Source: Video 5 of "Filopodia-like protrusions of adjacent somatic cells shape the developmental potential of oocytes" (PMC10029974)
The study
Mouse oocytes grow surrounded by somatic follicular cells, which send them thin actin-rich protrusions called transzonal projections (TZPs). The authors made mice lacking myosin-X (MYO10), a structural component of TZPs, in all cell types (Myo10-/- full) to ask what TZPs contribute to oocyte development.

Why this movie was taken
It follows microtubules in live oocytes, freed of follicular cells, during meiosis I. Microtubules are labelled with SiR-tubulin (yellow). Spinning disk imaging at 37°C, one image every 30 min, from 30 min to 14 h 30 min after nuclear envelope breakdown (NEBD). Three rows, one oocyte each: top, control; middle, Myo10-/- full oocyte that extruded a polar body (label "PB"); bottom, Myo10-/- full oocyte that did not (label "no PB"). Left column: maximum-intensity Z projection of SiR-tubulin; right column: the same signal merged with brightfield. Scale bar 10 µm.

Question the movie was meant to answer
How do the shape and position of the meiosis I spindle change over time in each oocyte, and do they differ between control and Myo10-/- full oocytes?

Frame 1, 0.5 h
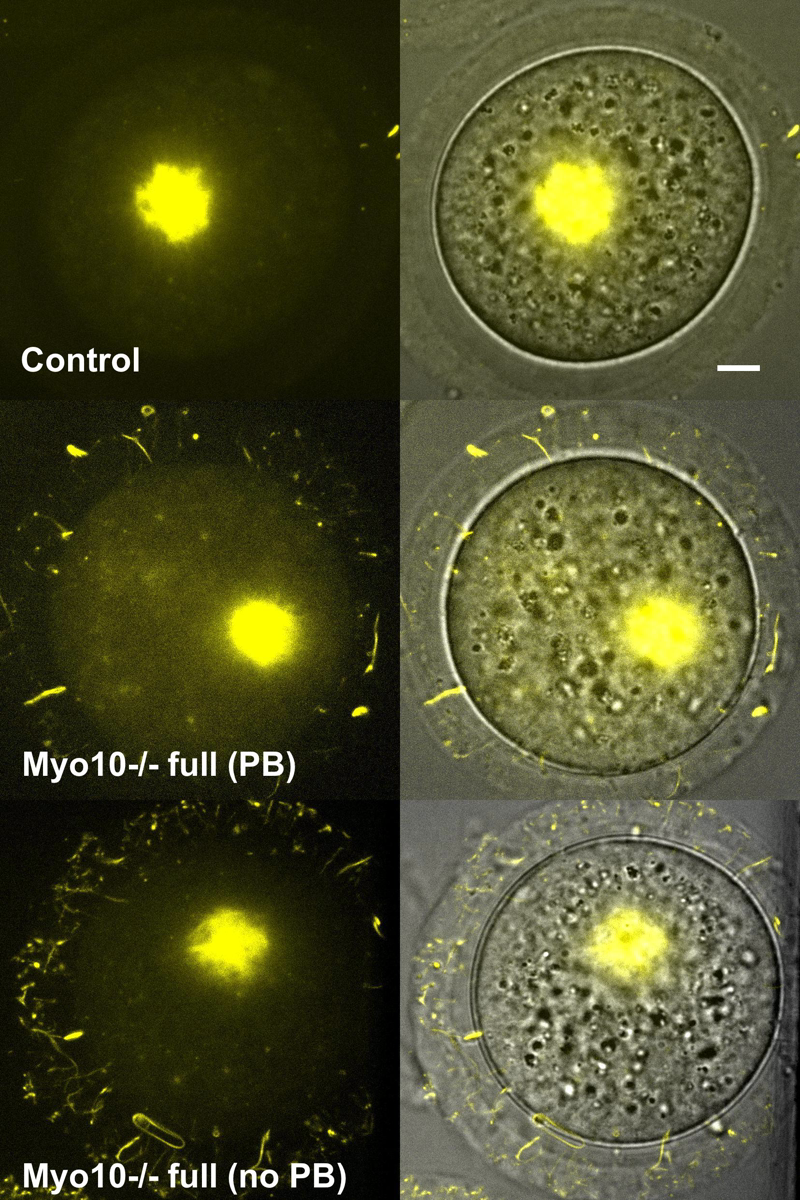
Each fully grown mouse oocyte has just resumed meiosis I and must build a spindle without centrioles. Normally, microtubules nucleate around the chromosomes and from acentriolar organizing centres, forming a ball that motors and crosslinkers sort into a bipolar, barrel-shaped spindle over several hours. An actin network then carries the spindle to the cortex, so that division sheds one small polar body and leaves the egg most of its cytoplasm. The movie asks whether oocytes that grew in Myo10-/- follicles, where MYO10 is missing from both the oocyte and the TZP-forming follicular cells, still shape and move the spindle this way.

Thirty minutes after NEBD, all three oocytes are at the ball stage: SiR-tubulin marks one compact microtubule mass, probably around the chromosomes (not labelled), with no clear long axis or poles. The mass is lobed and near the centre in the control, rounder and clearly off-centre in the PB oocyte, and more ragged and moderately off-centre in the no-PB oocyte. This probably reflects where each nucleus sat at NEBD, as seen in projection. Tubulin-positive filaments in the zona pellucida, conspicuous around both mutants, lie outside the oocyte and are probably remnants of follicular cell protrusions; one oocyte per condition cannot establish a genotype difference.

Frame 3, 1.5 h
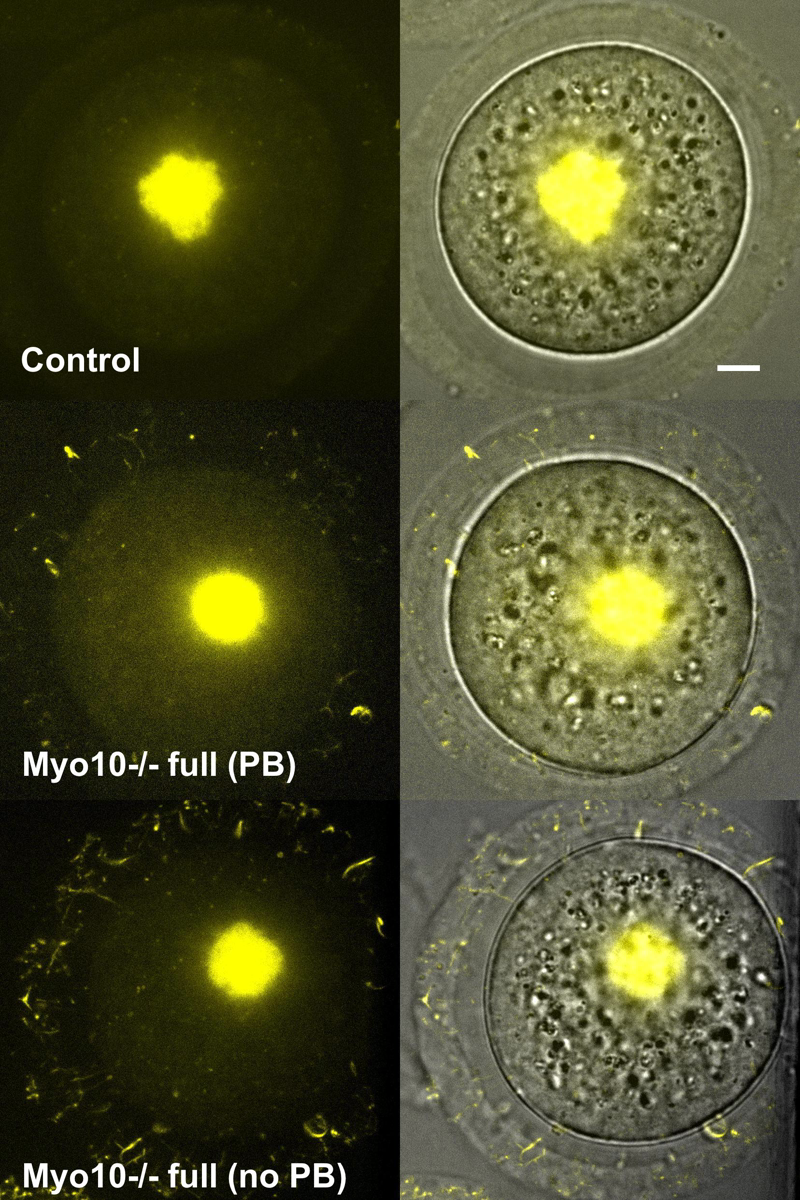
All three oocytes are still at the ball stage, and both mutants are now bringing the microtubule mass toward the cell centre. In the PB oocyte the mass moves inward by roughly 9 µm over the hour, continuing through both half-hours; in the no-PB oocyte it moves inward by about 4 µm. Both end a similar distance, nearly 7 µm, from the centre. The control mass, already nearly central, barely moves. Off-centre placement after NEBD was therefore partly corrected without MYO10, at least in these two cells. In other mouse oocyte work, actin-driven activity of cytoplasmic vesicles still centres large objects nonspecifically during meiosis I (PMC7054987), and microtubule-organizing centres outside the spindle may also help; which force acts here cannot be told from tubulin alone.

The no-PB oocyte's ragged mass gathers into a compact, rounder ball, probably as motors and crosslinkers pull in loose microtubules. The control stays lobed, and no oocyte shows a bipolar axis. Some zona filaments around the PB oocyte disappear, consistent with decaying protrusion remnants, although they may have left the imaged volume.

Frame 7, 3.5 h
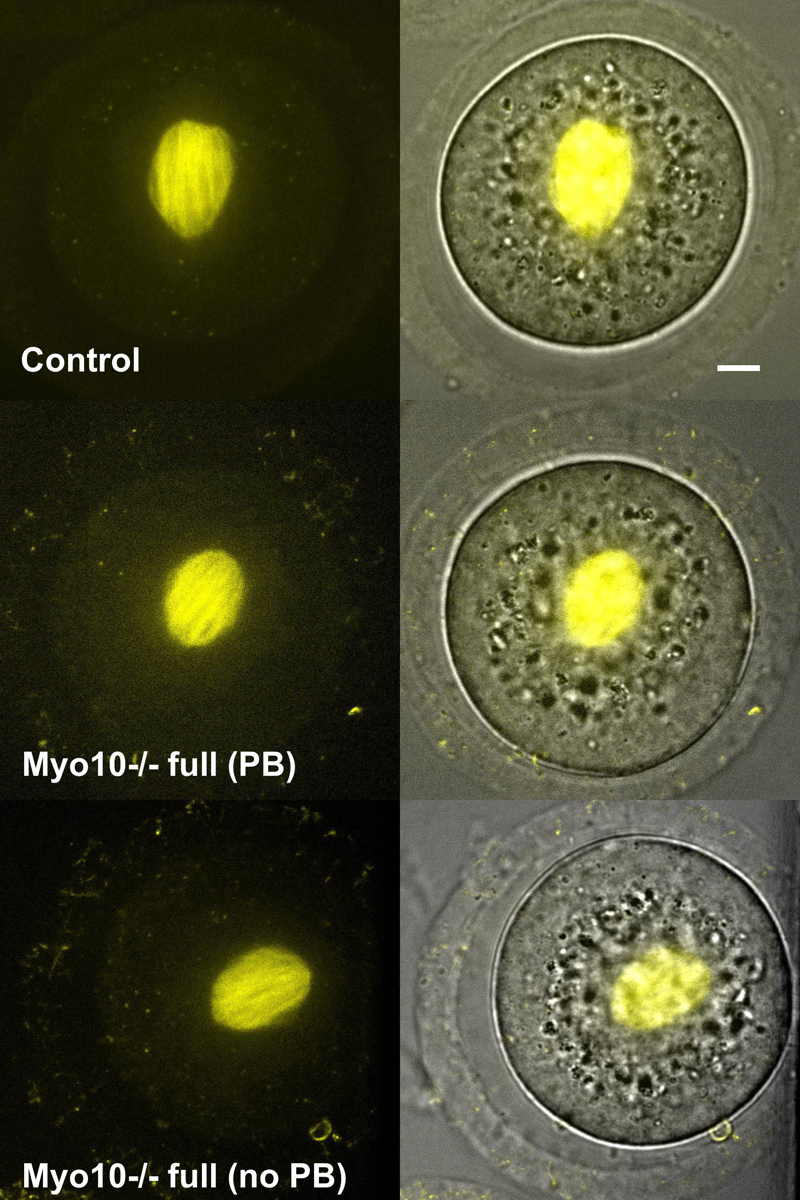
All three oocytes have now converted the microtubule ball into an elongated spindle, so bipolarization proceeds without MYO10 in these two cells. Control and PB oocytes begin first: by 3 h SiR-tubulin shows roughly parallel fibres and a slightly oval outline. The no-PB oocyte is still nearly round then, but is clearly elongated half an hour later. In other mouse oocyte work, kinesin-5 sliding of antiparallel microtubules and sorting of organizing centres drive this step. The no-PB delay is small and could partly reflect its axis turning into the plane of view. Projected length is about 28 µm in the control and 24 µm in both mutants, with broad ends and no focused poles yet.

No spindle has started toward the cortex. Both mutants' spindles instead drift a few micrometres closer to the centre, continuing the earlier correction. Granules gather around the spindle, leaving a clearer peripheral cytoplasm in all three oocytes. Zona filaments around the mutants keep fading, supporting decay of severed protrusions, though bleaching may contribute.

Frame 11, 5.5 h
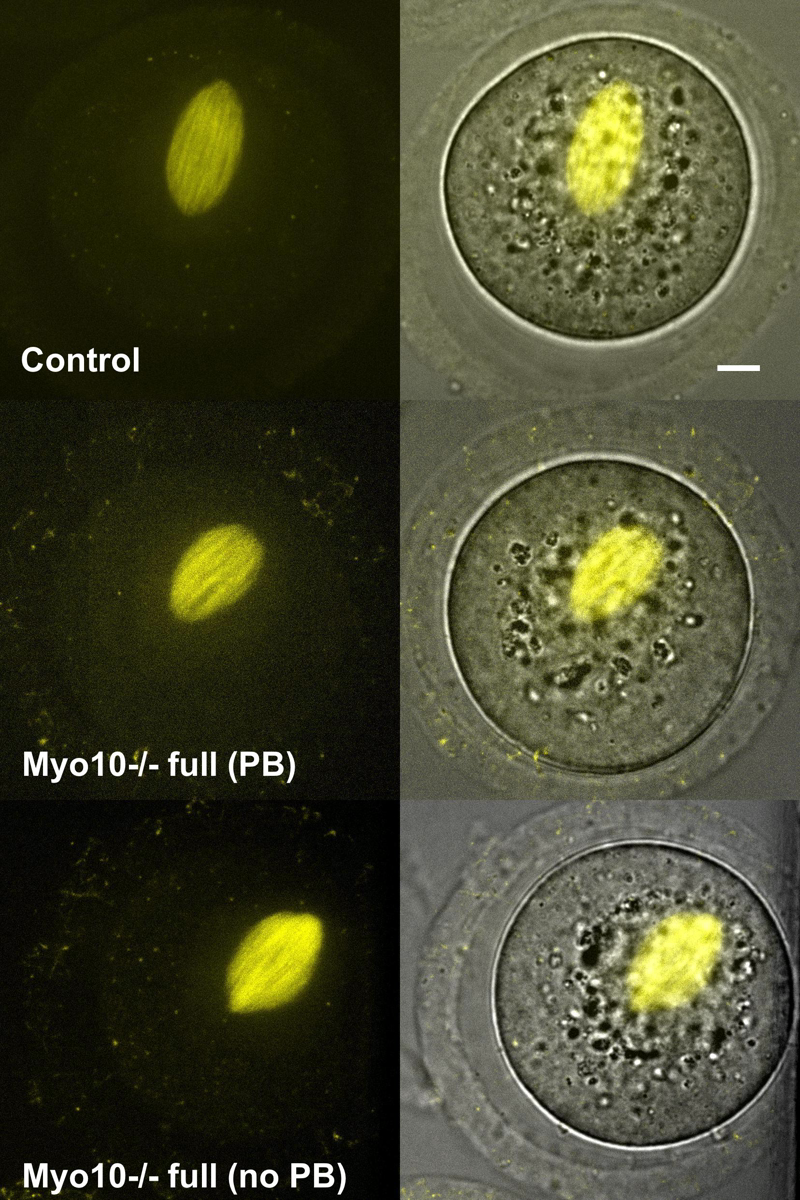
All three oocytes have finished basic spindle assembly and begun carrying the spindle off-centre, so lack of MYO10 blocks neither step in these two cells. Spindle position changes little until about 4–4.5 h; each spindle then heads for the cortex led by one pole, its centre ending roughly 5–7 µm farther from the oocyte centre than at 3.5 h. The leading pole of the control spindle is now about 10 µm from the membrane. In other mouse oocyte work, a cytoplasmic actin network, with formin-2 and myosin activity, powers this long-axis migration.

Meanwhile the spindles lengthen to about 33 µm in the control, 28 µm in the PB oocyte and 31 µm in the no-PB oocyte. The control and PB spindles both narrow by 2–4 µm, consistent with continued microtubule sliding and bundling, while the no-PB spindle keeps nearly its earlier width. The no-PB spindle also turns by roughly 20° before and during its departure, and its trailing pole becomes pointed while the leading pole stays broad, perhaps reflecting uneven pole organization. Granules mostly lag behind the moving spindles, forming larger clumps in the PB oocyte.

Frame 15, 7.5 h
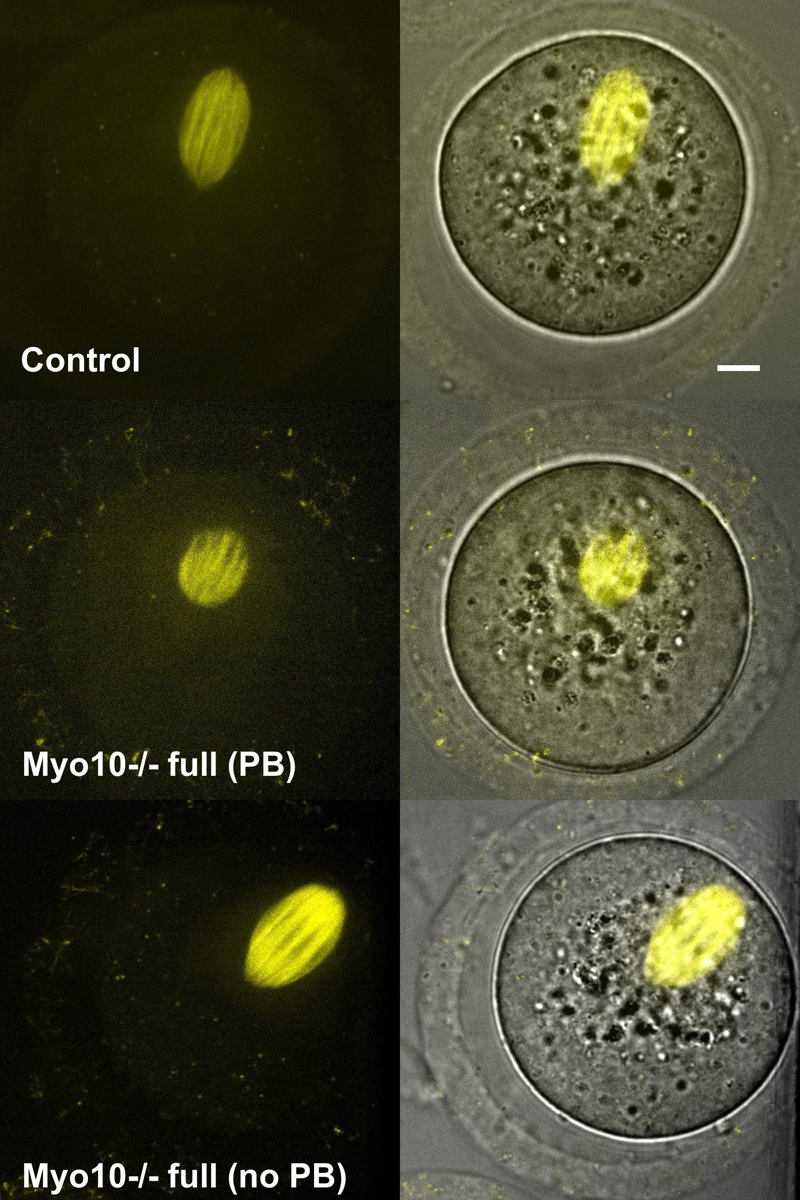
All three oocytes remain in meiosis I with intact spindles, and the two mutant spindles now diverge in their path. The no-PB oocyte, despite lacking MYO10, continues carrying its spindle toward the cortex along its long axis: the spindle advances about 6 µm relative to the cell, leaving its leading pole only about 4 µm from the membrane in projection. The control advances slightly less, to about 8 µm. Granules stay behind, as expected if actin forces move the spindle rather than the whole cytoplasm.

The PB spindle barely travels in projection, but its outline shortens steadily from about 28 to 20 µm and becomes much rounder. It has probably tilted out of the image plane, so migration toward a cortex above or below could be hidden; true shortening is less likely but cannot be excluded. The control's smaller shortening, to about 29 µm, is similarly ambiguous.

Microtubules now form distinct bundles separated by darker gaps, clearest in the no-PB and control spindles. These are probably maturing kinetochore fibres, with chromosomes possibly occupying some gaps. No oocyte shows anaphase.

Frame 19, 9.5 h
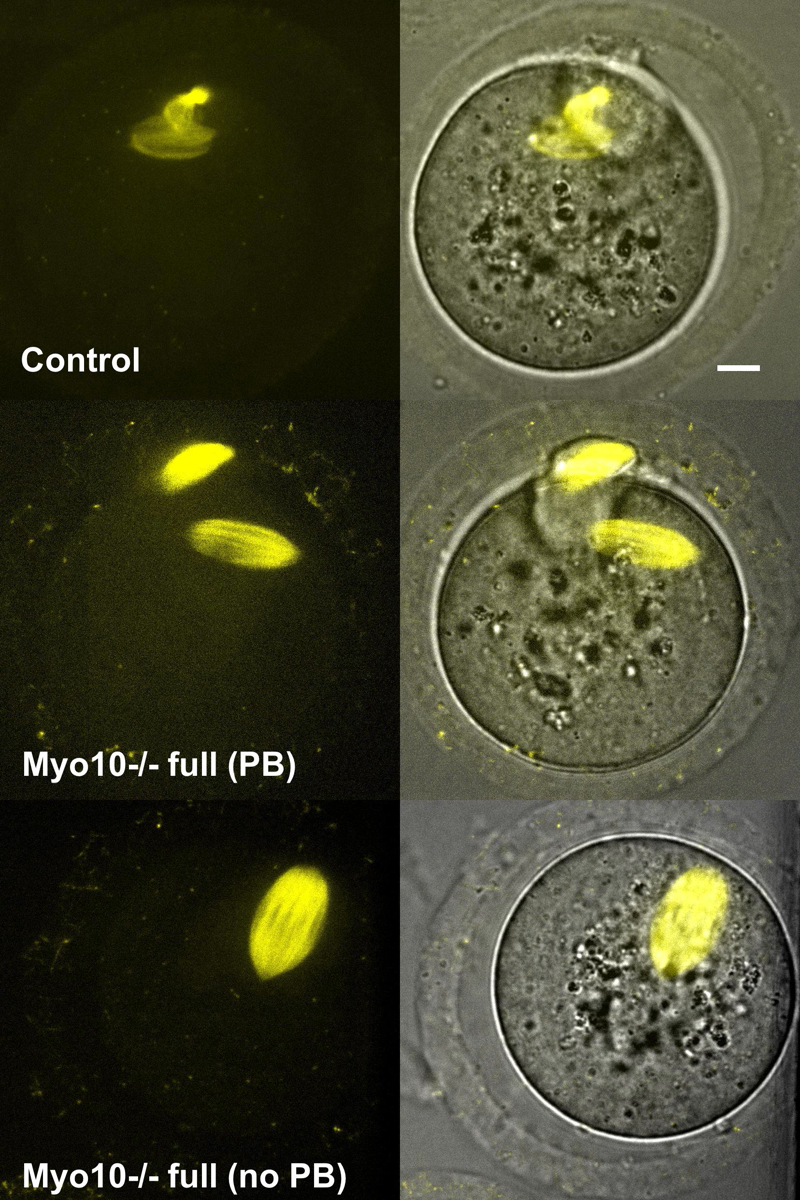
The control and PB oocytes complete meiosis I, so this Myo10-/- full cell can divide asymmetrically without MYO10. The PB oocyte shows a polar body bulge first, at 8 h, overlying its still-round spindle. This supports the earlier reading that the spindle had turned end-on. The control follows by 8.5 h. In both, SiR-tubulin then narrows into a bridge between polar body and egg, as expected when the central spindle is bundled and squeezed by the actomyosin ring.

Both then rebuild microtubules without an interphase, as normally happens on the way to meiosis II. By 9.5 h the PB egg has a bipolar spindle about 27 µm long, and its polar body a compact array; the control's new spindle is smaller, beside a bridge remnant.

The no-PB oocyte stays in meiosis I. Its spindle pivots roughly 20° but remains intact, its leading pole still about 4 µm from the membrane. Arrival near the cortex therefore does not trigger division; anaphase onset is probably held back, perhaps by the spindle checkpoint or weak APC/C activation.

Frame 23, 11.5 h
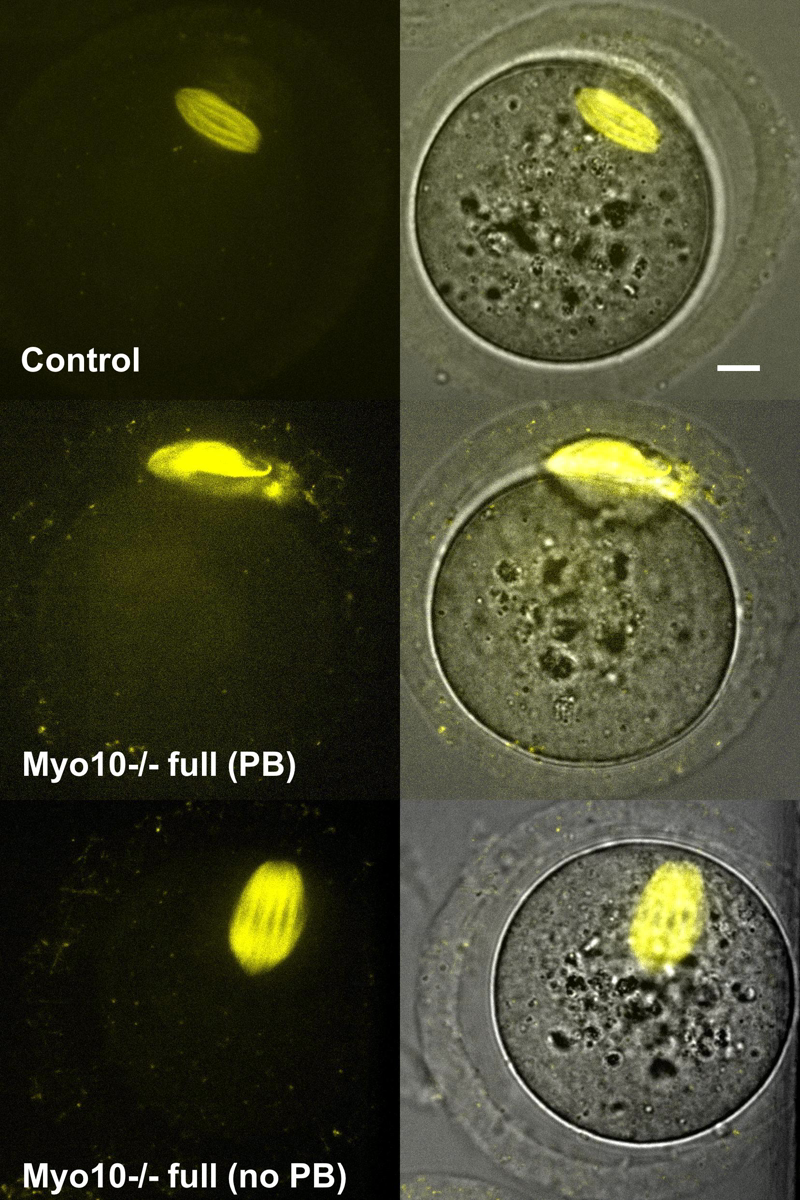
The control egg finishes turning its post-division microtubules into a meiosis II spindle. The bridge remnant disappears after 11 h, leaving a clean bipolar barrel about 24 µm long, lying almost parallel to the nearby cortex. Eggs normally hold such a spindle in metaphase II until fertilization. Between 11 and 11.5 h the control polar body abruptly loses its refractile border together with its microtubules, leaving a pale granular cap in the same place outside the egg. It has probably lost membrane integrity, an early degeneration that needs no MYO10 defect.

The Myo10-/- PB egg's spindle dims, blurs and shortens in projection from 10 h, leaving only a diffuse haze by 11 h. The haze does not simply fade: it shifts roughly 15 µm across the egg between 10.5 and 11.5 h. The egg has therefore probably rolled, or slid its spindle along a cortex above or below the imaged volume; disassembly on meiotic exit is less likely but possible. The polar body's microtubules spread into an irregular array.

The no-PB oocyte keeps its meiosis I spindle about 3 h after the others divided. It pivots another 10° or so, its leading pole sliding beside the cortex without a polar body bulge. Persistent bundles support delayed or blocked anaphase rather than failed spindle maintenance.

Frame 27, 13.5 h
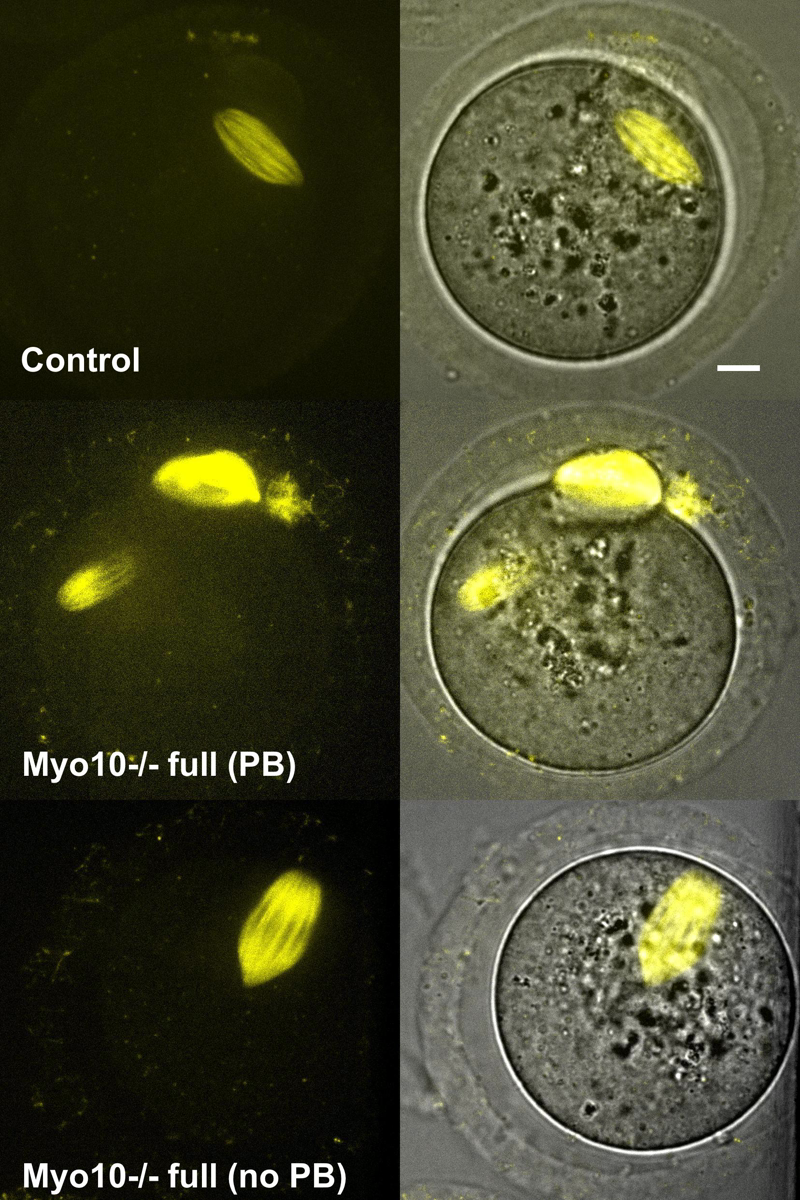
The Myo10-/- PB egg still has its microtubule spindle, which supports displacement of the spindle over exit from meiosis. The SiR-tubulin haze continues across the egg to 12 h, and by 12.5 h parallel fibres appear near the cortex on the far side from where the spindle was last sharp, some 30 µm away in projection; they then stay in place. The polar body hardly shifts meanwhile, so the spindle moved relative to it, either because the egg turned beneath it or because the spindle slid along the hidden cortex; local reassembly is less likely. About 22 µm is visible by 13.5 h; the dim inner end probably still tilts out of the imaged volume. The polar body's microtubules gather into a rounder mass beside a separate spiky cluster.

The control keeps a meiosis II barrel of about 26 µm, consistent with metaphase II arrest. It travels some 10 µm around the egg at nearly constant depth, away from its pale polar body, through egg rolling or sliding along the cortex.

The no-PB oocyte, about 5 h after the others divided, still holds a bundled meiosis I spindle. It swings back 10–15°, mostly between 12 and 12.5 h, reversing part of its earlier turn, without anaphase or a bulge, strengthening the case for metaphase I arrest.

